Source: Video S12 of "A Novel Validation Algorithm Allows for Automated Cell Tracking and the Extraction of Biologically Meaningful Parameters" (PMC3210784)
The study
The authors develop software that follows unlabelled cells through time-lapse micrographs and checks its own tracks, in order to measure properties of cell cultures. They use adult stem cells isolated from the exocrine pancreas of the rat, and for comparison human skin fibroblasts.

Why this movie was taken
It is position 8 of 10 filmed in one dish of the rat pancreatic stem cells (apparently the passage 31 set, data set C), to compare fields. The cells are untreated, in medium with 10% serum at 37°C and 5% CO2. Single greyscale panel, no fluorescent marker; transmitted light, 4x phase-contrast objective (phase contrast or oblique illumination is not stated for this movie). Cells appear bright on grey. 428 frames; the set was observed over about three days; its frame interval is not stated (10 or 15 min in other sets). No clock or scale bar; the original camera pixel was 1.6 µm, but the movie has been resized.

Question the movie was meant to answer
How do cell number, cell area and the fraction of the surface covered behave over time in this field, and does it resemble the other positions?

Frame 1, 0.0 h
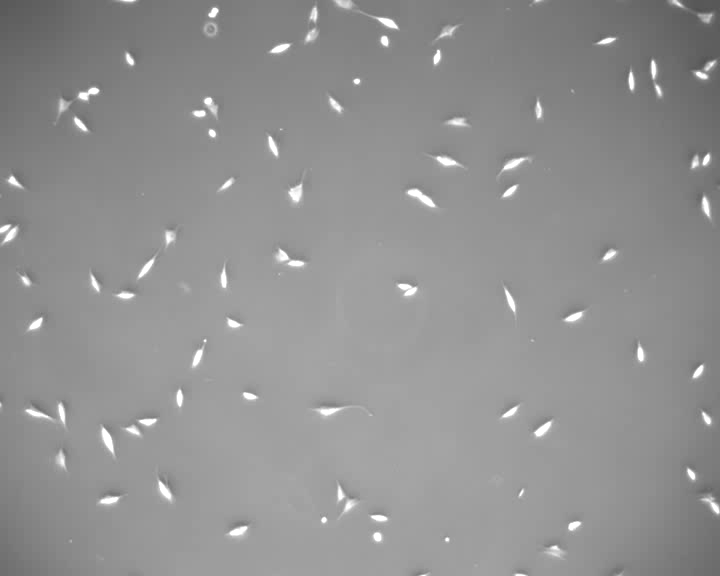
These are adherent, mesenchymal-like stem cells from the rat exocrine pancreas, living on a culture surface in serum medium. Such cells normally attach through integrin adhesions, pull themselves along with actin-driven protrusions and myosin contraction, and round up to divide before the daughters respread. Serum supplies both adhesion proteins and growth factors, so with no treatment applied, the movie asks how division, loss and migration together set cell number, how far each cell spreads, and how fast the surface fills.

At the start the population is sparse: roughly 80 to 100 cells occupy only a few percent of the surface, leaving most of them free of contact and with ample room to move and multiply. Most are already attached and polarized, as their compact spindle bodies with tapered ends show; a few trail long, thin processes, probably tails still adhering behind a moving body, and a few are broader and multipolar. Their brightness reflects thickness and refraction, suggesting that many are still only modestly spread. Several cells lie in close pairs, which could be recent sisters or chance neighbours. The few small, round, very bright bodies may be mitotic, poorly attached or dying; one frame cannot separate these.

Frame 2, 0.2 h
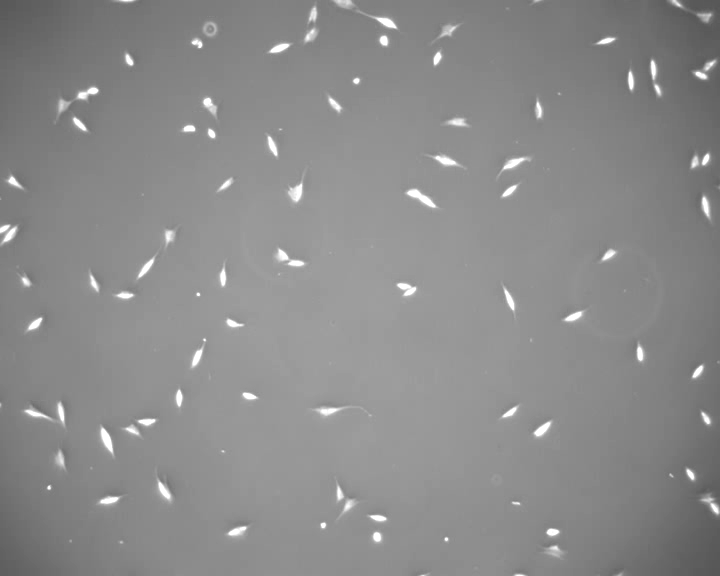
Most of the population is firmly anchored: over this single short step the spindle and multipolar cells keep their positions, orientations and tails. Mesenchymal cells usually crawl only tens of micrometres per hour, so adhesion turnover and actin-driven advance have had little time to show. The long trailing processes neither retract nor extend clearly.

The exceptions help sort the compact bright bodies. A rounded pair near the upper edge seems to have shifted by more than a cell length and now looks like an irregular clump. A compact cell near the lower edge also moves by about a body length, and a small rod beside it turns and drifts. Such jumps without spreading suggest weak attachment, with medium currents or rolling moving the cells and debris, though matching them between two frames is uncertain. Other round bodies hold their place, so they are probably tethered and could still be mitotic or dying. No division is evident, and surface coverage is essentially unchanged.

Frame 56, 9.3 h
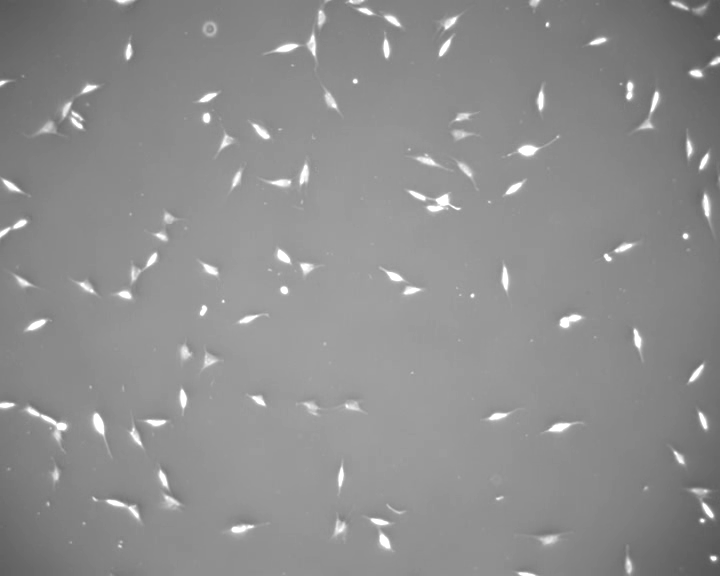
The population has entered visible proliferation, and division now adds cells faster than loss removes them. It began early: in the left half, three spindle or multipolar cells were round by about 4 h and double by 4.9 h. A spindle just below rounded at 4.4 h, became a doublet by 5.4 h and had flattened into two neighbouring daughters by 7.3 h. A multipolar cell in the upper right did the same, with both daughters spread within about 1.5 h of the doublet stage. The long-tailed cell near the centre was also replaced by two spread cells. Mitotic cells probably dismantle most adhesions and stiffen their actin cortex, then rebuild adhesions as they respread; the dim, broad daughters fit this thinning.

At least three more compact pairs, two on the right and one in the upper left, now appear where single spindles stood, so those cells have probably just divided. Entry is asynchronous. Two of the ambiguous round bodies seen earlier have since become spindles, so they were viable; others disappeared, probably detached. Cell number is perhaps a quarter higher, migration remains local, and most of the surface is still bare.

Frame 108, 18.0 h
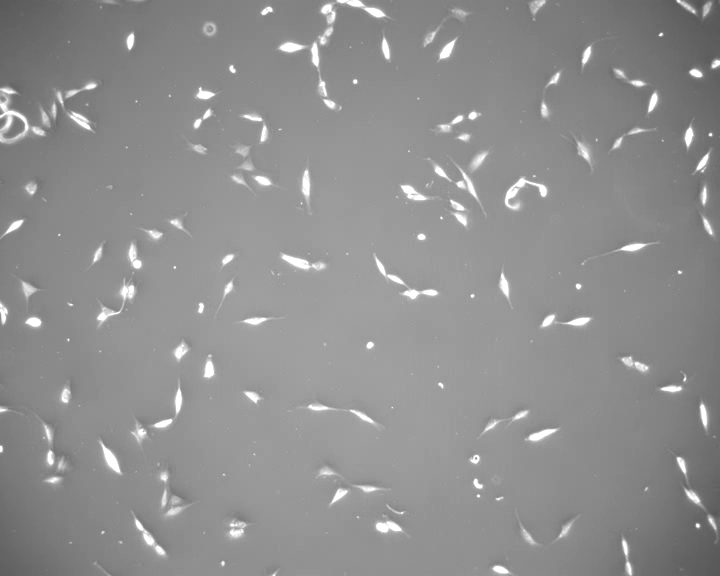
Division continues in overlapping waves, so cell number rises further, perhaps by another third, while most of the surface stays bare. Two of the pairs suspected earlier on the right are confirmed as sisters: each spread and elongated into two spindles, one pair staying joined end to end by a thin strand, possibly a persistent bridge or simple contact. A broad, flat cell near the lower right was still spread at 14.5 h, round at 15.0 h, lobed at 15.5 h and two bodies by 16.0 h; two spread daughters now take its place, so spreading does not mean leaving the cycle. A lone spindle between it and the centre ran the same course from 12.8 to 13.8 h. Rounding to recognisable daughters thus takes about an hour.

Daughters differ in dispersal. The pair from the long-tailed cell in the upper right moved several body lengths apart, whereas many others stay close, building chains and clusters. Another spindle lengthened its trailing process as its body advanced slightly, probably because rear adhesions release slowly.

Small round bodies come and go, so some loss probably continues. The large coiled structures that appeared abruptly are probably floating material; one obscures a newly divided pair.

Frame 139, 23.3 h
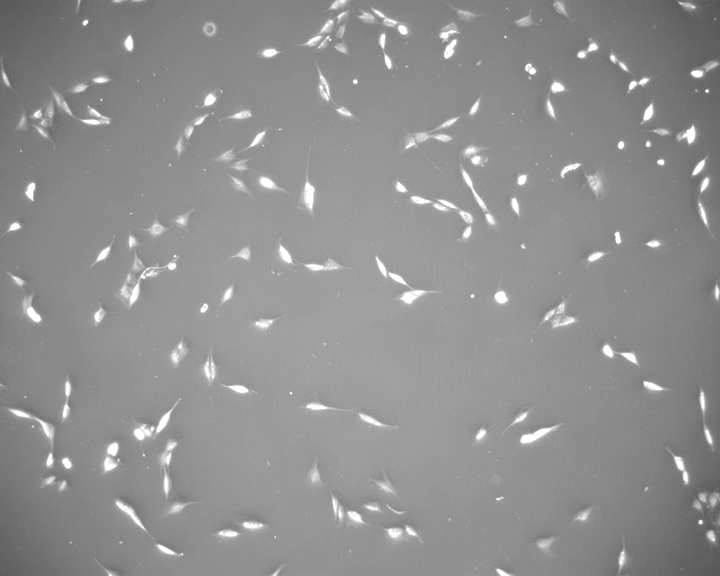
Proliferation has intensified, and some neighbouring cells now divide almost in step. In the upper right, two touching sister spindles rounded within about 20 minutes of each other near 21 h, and four compact daughters replaced them by 22.1 h. On the right, the two strand-linked sisters rounded at 19.1 and 20.4 h, leaving a cluster of flattened daughters. Both pairs were born near 9 h, so their cycles are only about 10 to 12 h. Such synchrony probably reflects shared inheritance: in lineages of other mammalian cells, cycle lengths of relatives are correlated [PMC7018508].

The long-tailed cell further right rounded by 21.4 h with its tail still anchored, then split into two spindles that moved apart, so a mitotic body can lift while peripheral adhesions persist. Rounding does not always yield two visible daughters: the spindle below the touching pair was round from 20.9 to 21.6 h, then stretched into what still looks like one cell, either a failed division or daughters lying over each other. Another spindle has just rounded, with a fine fibre left behind.

The coiled material has drifted between sites, confirming it floats, and the pair it hid has become two separate cells. Cell number is perhaps a fifth higher, but daughters mostly settle nearby, so the central surface remains bare.

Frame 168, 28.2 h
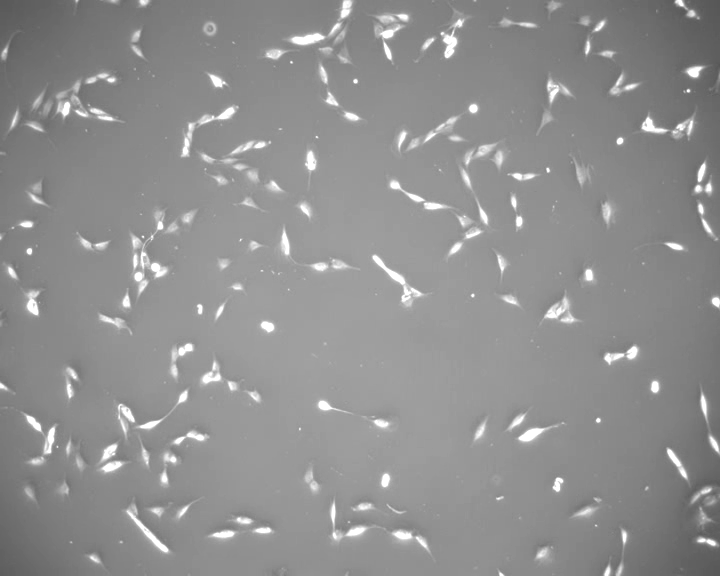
The culture is now in a dense burst of division: more than half a dozen cells entered mitosis within five hours, raising cell number by perhaps another fifth. The cell that had just rounded while leaving a fine fibre was indeed mitotic, and its two daughters are now separate and spread. A broad, ragged cell in the upper right also rounded within an hour, was double by 25 h, then became two elongated cells that moved apart.

Left of centre, spindles and flat cells rounded one after another, showing that both shapes are cycling. One spindle was round at 24.1 h, double at 25.0 h and two spread daughters by 26.5 h, consistent with rapid adhesion loss, cytokinesis and re-adhesion. A flat neighbour only became a bright doublet by 28.2 h, so entry remains staggered.

Each rounding briefly uncovers surface that the respreading daughters reclaim. Because most daughters settle near their birthplace, clusters and chains thicken while the central lower surface stays largely bare.

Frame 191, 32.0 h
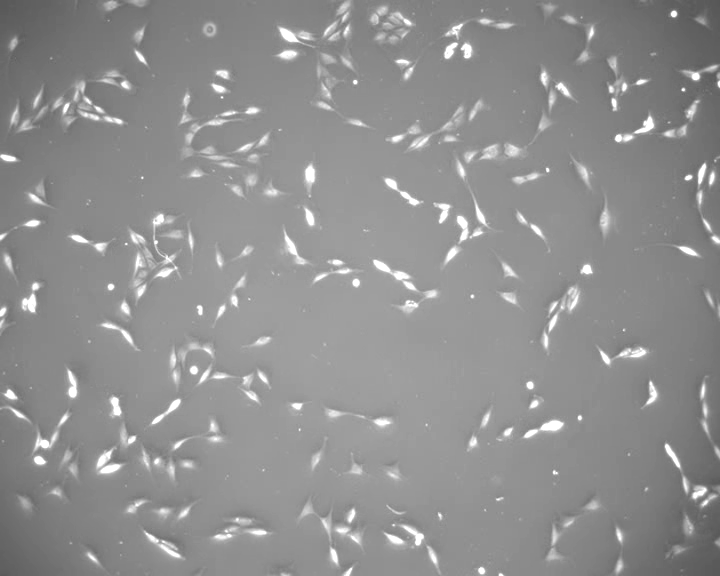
The division burst continues, so cell number probably rises by about a third, and some local groups are now crowded while the wider surface stays open. In the uppermost cluster, several cells rounded from about 28.8 to 29.5 h, leaving a tight cobblestone patch of roughly eight flattening cells. Neighbours probably leave these daughters little room to elongate, so the shape need not mean a change in identity. In the triangular group at right, descended from the strand-linked sisters, the upper cells rounded together near 30.2 h and respread into packed spindles, while two lower ones stayed elongated. Their mothers divided at about 19.5 to 21 h, so this cycle was probably only about 10 h.

Where space is free, daughters separate. The bright doublet left of centre became two spindles several body lengths apart, and the lower-central doublet became two flat cells by 30.0 h. Two neighbouring lower-right spindles, sisters born near 13.5 h, rounded together by 29.8 h and were double by 30.5 h. Sisters can thus stay in step through a longer cycle of about 16 h, although shared local conditions could contribute.

Fresh rounded cells and doublets in the lower left and mid-field chain show that entry has not stopped. The lower-central surface remains largely bare, so growth still outpaces dispersal.

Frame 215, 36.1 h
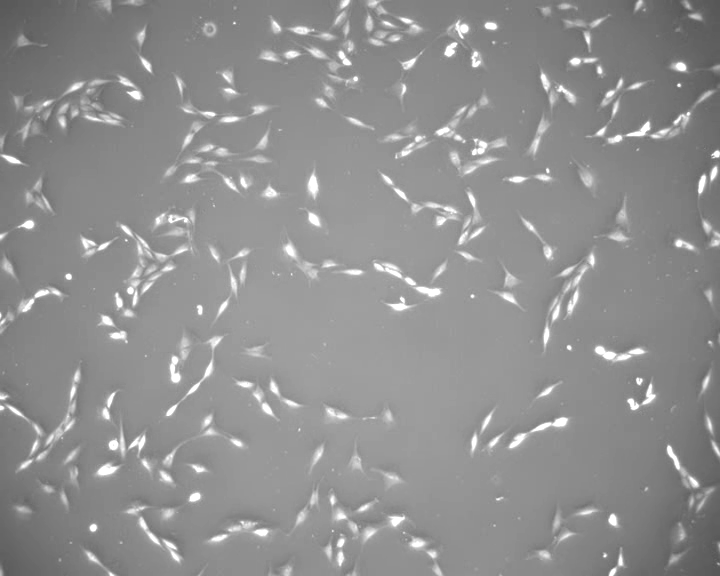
Division continues, and broad, flat cells are now among the clearest examples. Two touching flat cells in the upper right rounded together at 32.7 h, and their progeny were already flattening by 33.4 h. A broad spindle nearby rounded by 33.4 h, was double by 34.7 h and is now two thin, spread daughters. The long-tailed cell to its right lost its visible tail on rounding, then divided into a pair that remains compact, so adhesion recovery varies between cells.

The uppermost cobblestone patch has loosened into elongated spindles. This supports the earlier reading that its shape reflected recent division and crowding, not a change in identity. The triangular group on the right has likewise stretched into an aligned chain, probably as daughters regain polarity and crawl along one another.

A few ragged, bright bodies near the top have stayed compact for four hours, longer than mitosis takes here, so they may be dying, arrested or slow to respread. Net growth continues, by nearly a fifth, but the lower-central surface is still mostly bare.

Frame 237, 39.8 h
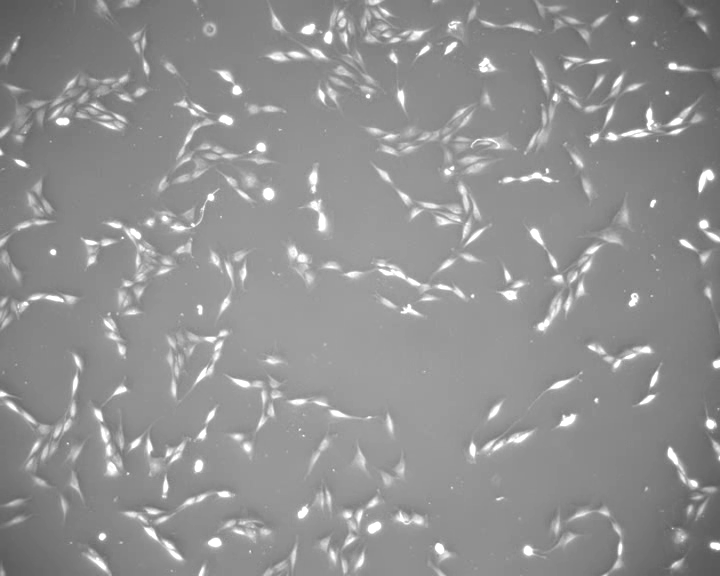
The culture keeps cycling through staggered mitoses, and cell number probably rises by more than a fifth. Left of centre, a bright doublet became thin, attached daughters by 36.8 h, so re-adhesion can take under an hour. The spindle beside them rounded by 39.1 h and is now a short chain. A broad flat cell in mid-field rounded by 38.6 h and is now two daughters. In the lower left, several neighbours divided between about 37 and 39 h, and most of their progeny now form spindle chains.

Near the top, several of the ragged bodies have given way to spindles, and a similar one at right resolved into two, so some were probably blebbing daughters that respread slowly. Others stay compact and may be dying.

One lower-right spindle moved outward, drawing a long, thin rear process, probably held by unreleased adhesions. Most daughters still join existing chains, so rising numbers fill the edges of clusters while the central surface stays bare.

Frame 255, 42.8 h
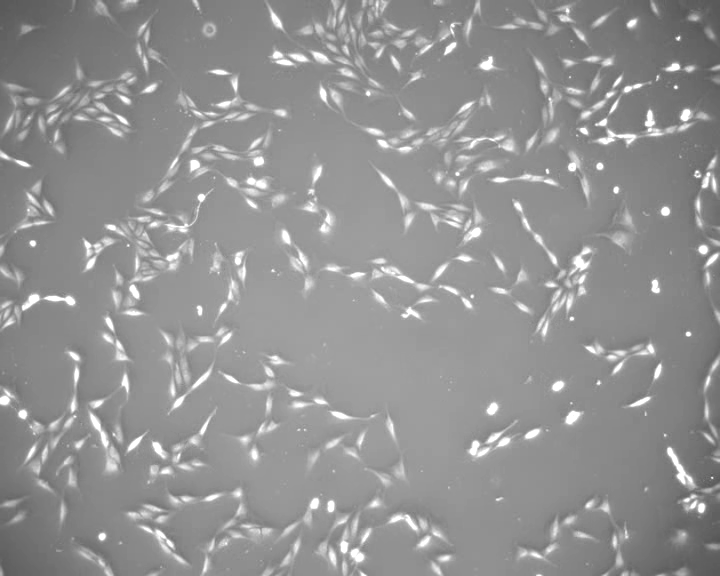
Division continues in local bursts, and the aligned group on the right now gives another estimate of cycle length. Some of its cells rounded near 30.2 h; several round again by 41.8 h, form compact daughters by 42.3 h and are flattening into a packed patch by 42.8 h. If these are the same lineages, their cycle is about 11.5 h, within the 10 to 12 h suggested earlier, and relatives stay nearly in step. Two broad, flat, overlapping cells touching this group have not divided. They are the daughters of the broad spindle that split near 34.7 h, so they are only about 8 h old, and contact with dividing neighbours does not draw them into mitosis.

Nearby, a bright spindle was double by 40.3 h and a stretched chain by 41.3 h. The lower-right cell with the long rear process has lost that process and rounded, as has its neighbour, probably entering mitosis.

Smooth spheres appear in the bare right-hand area from 41.5 h and shift between frames. No spindle preceded them there, so they probably floated in as loosened mitotic or dying cells. Net number perhaps rises by a sixth, but the central surface stays empty.

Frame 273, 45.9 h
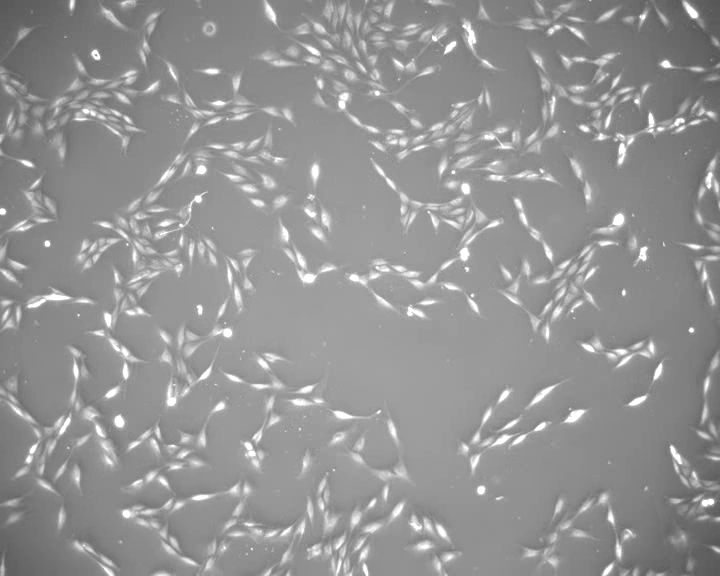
The culture is finishing one cluster of mitoses while new cells enter, so number probably rises by nearly a fifth. The lower-right cells that had rounded were mitotic: they were already stretching by 43.3 h, and their progeny now form two nearly parallel spindle chains. The rounded pairs at the lower centre likewise became spindles.

The two flat sisters beside the right-hand group have now reached mitosis on their own schedule. One rounded by 44.3 h, was double by 44.9 h and flattened by 45.4 h; the other is only now rounding. Counted from their birth near 34.7 h, their cycles are about 9.5 and 11 h, so flat cells cycle as fast as their spindle neighbours, and sisters can differ by an hour or more. The right-hand group has late rounded cells at 43.3–44.3 h, then loosens from a compact patch into aligned spindles as daughters spread.

Most smooth spheres have left the right-hand area, and a ragged clump keeps drifting, probably detached, possibly dying cells. The centre stays bare because daughters still settle locally.

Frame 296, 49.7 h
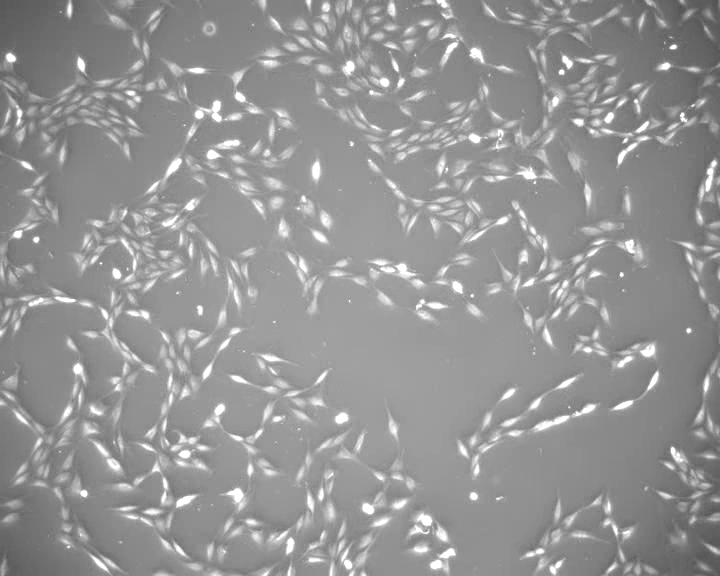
The culture is in another widespread round of division, and number probably rises 10–15%. In the lower-left cluster two adjacent cells were spread at 47.2 h, round at 47.9 h and replaced by packed flat cells by 48.4 h, so rounding to recognisable daughters again took little over an hour at most. Two spindles at the end of a neighbouring chain also rounded by 47.9 h, and thin, dim cells took their place by 49.7 h, consistent with division and rapid re-adhesion.

The broad cell rounding beside the right-hand group has likewise given way to flat cells, probably its daughters. In the lower-right chains, progeny align end to end, probably guided by contact with existing cells. Fresh rounded cells in the upper-left and uppermost clusters show that entry continues. Clusters increasingly join into a network, but the central gap persists because few cells leave its borders.

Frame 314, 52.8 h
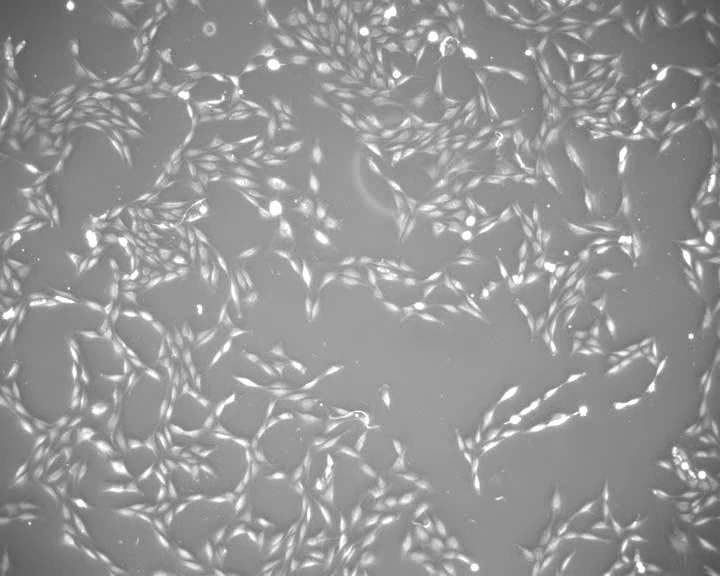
The culture stays in asynchronous division and probably gains about a quarter in number, and two isolated cells show how division orients its daughters. A lone spindle above mid-field was round by 50.2 h and lumpy or double by 50.8 h; two thin cells now lie along its former long axis. Another at the lower-left border of the bare gap rounded by 51.3 h, and its apparent daughters have separated along the mother's axis, one toward the open surface. In other cells, retraction at the edges during rounding is thought to hand the interphase shape on to the mitotic spindle [PMC4910015], although spindle–cortex crosstalk alone can also preserve the long axis through rounding [PMC7521479]; either could act here. Drifting coiled material briefly overlay this division.

Just inside that border, a spindle rounded by 50.2 h and gave compact progeny by 50.8–51.3 h, now flat and clustered. Cells in the mid-field chain rounded at 50.8 h and were respreading by 51.8 h. Fresh rounded cells within the lower-right chain suggest renewed entry there. Clusters thicken and join, but such small outward displacements barely narrow the central gap.

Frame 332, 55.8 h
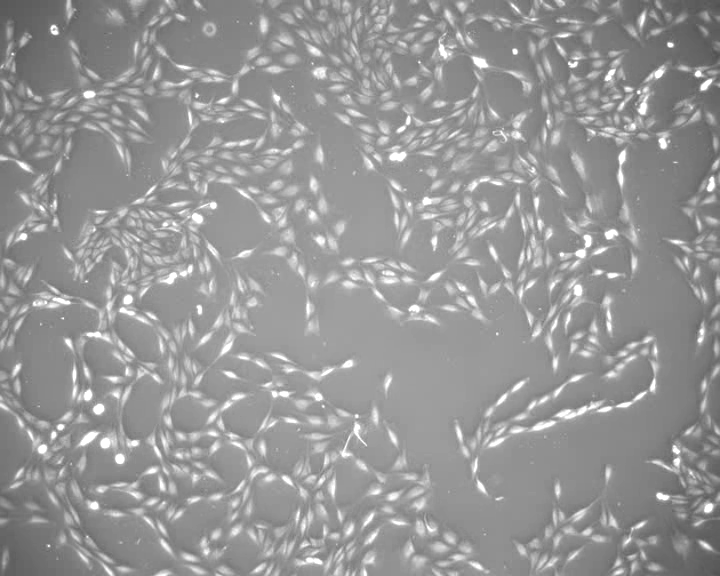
Division still builds the network from within, and the lower-right chains now show how it joins neighbouring strands. The rounded cells there were probably mitotic as suspected: elongated cells replaced them, and by about 53.8 h the lower strand had reached the hook-shaped chain beside it. The upper strand has also met that chain, leaving a nearly closed loop around bare surface. Daughters probably elongated along existing contacts, with local crawling closing the short gaps.

Above mid-field, rounding was staggered within a cluster: some cells were round at 53.3 h, and others formed compact doublets at 54.3–54.8 h. All are largely flat by 55.3–55.8 h. The left-hand cluster has likewise settled into a packed patch. Several lower-left cells and part of the right-hand chains have only just rounded, probably starting another local burst.

A bright clump on the right stays compact for all three hours, so it may be dying or arrested. Number perhaps rises another 10%, but the central gap remains open.

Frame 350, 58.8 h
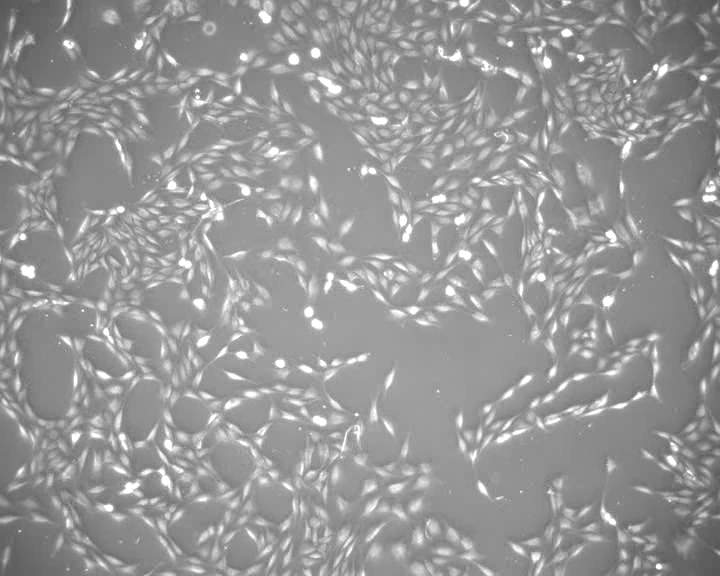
The culture is in another broad burst of mitosis, and number probably rises 10–15%. The rounded lower-left cells were indeed dividing: most were round at 55.8 h, several were double by 56.3 h, and spread cells had largely replaced them by 56.8–57.3 h. Their neighbours followed, rounding at 57.8–58.3 h and already looking irregular and partly flattened at 58.8 h. Adhesion loss, cytokinesis and respreading can thus take about an hour, even among crowded cells.

Two flat cells at the tip of a strand entering the bare gap stay spread until 58.3 h, then are both round by 58.8 h, probably kin entering mitosis nearly together. Below them, the end cell of another strand rounded by 57.3 h and was double by 57.8 h. Its apparent daughters then elongated along the strand, carrying its tip roughly a cell length outward.

Division at free ends therefore extends strands slightly, but the central gap and the lower-right loop remain open. Fresh rounded cells across the upper half show that the burst continues.

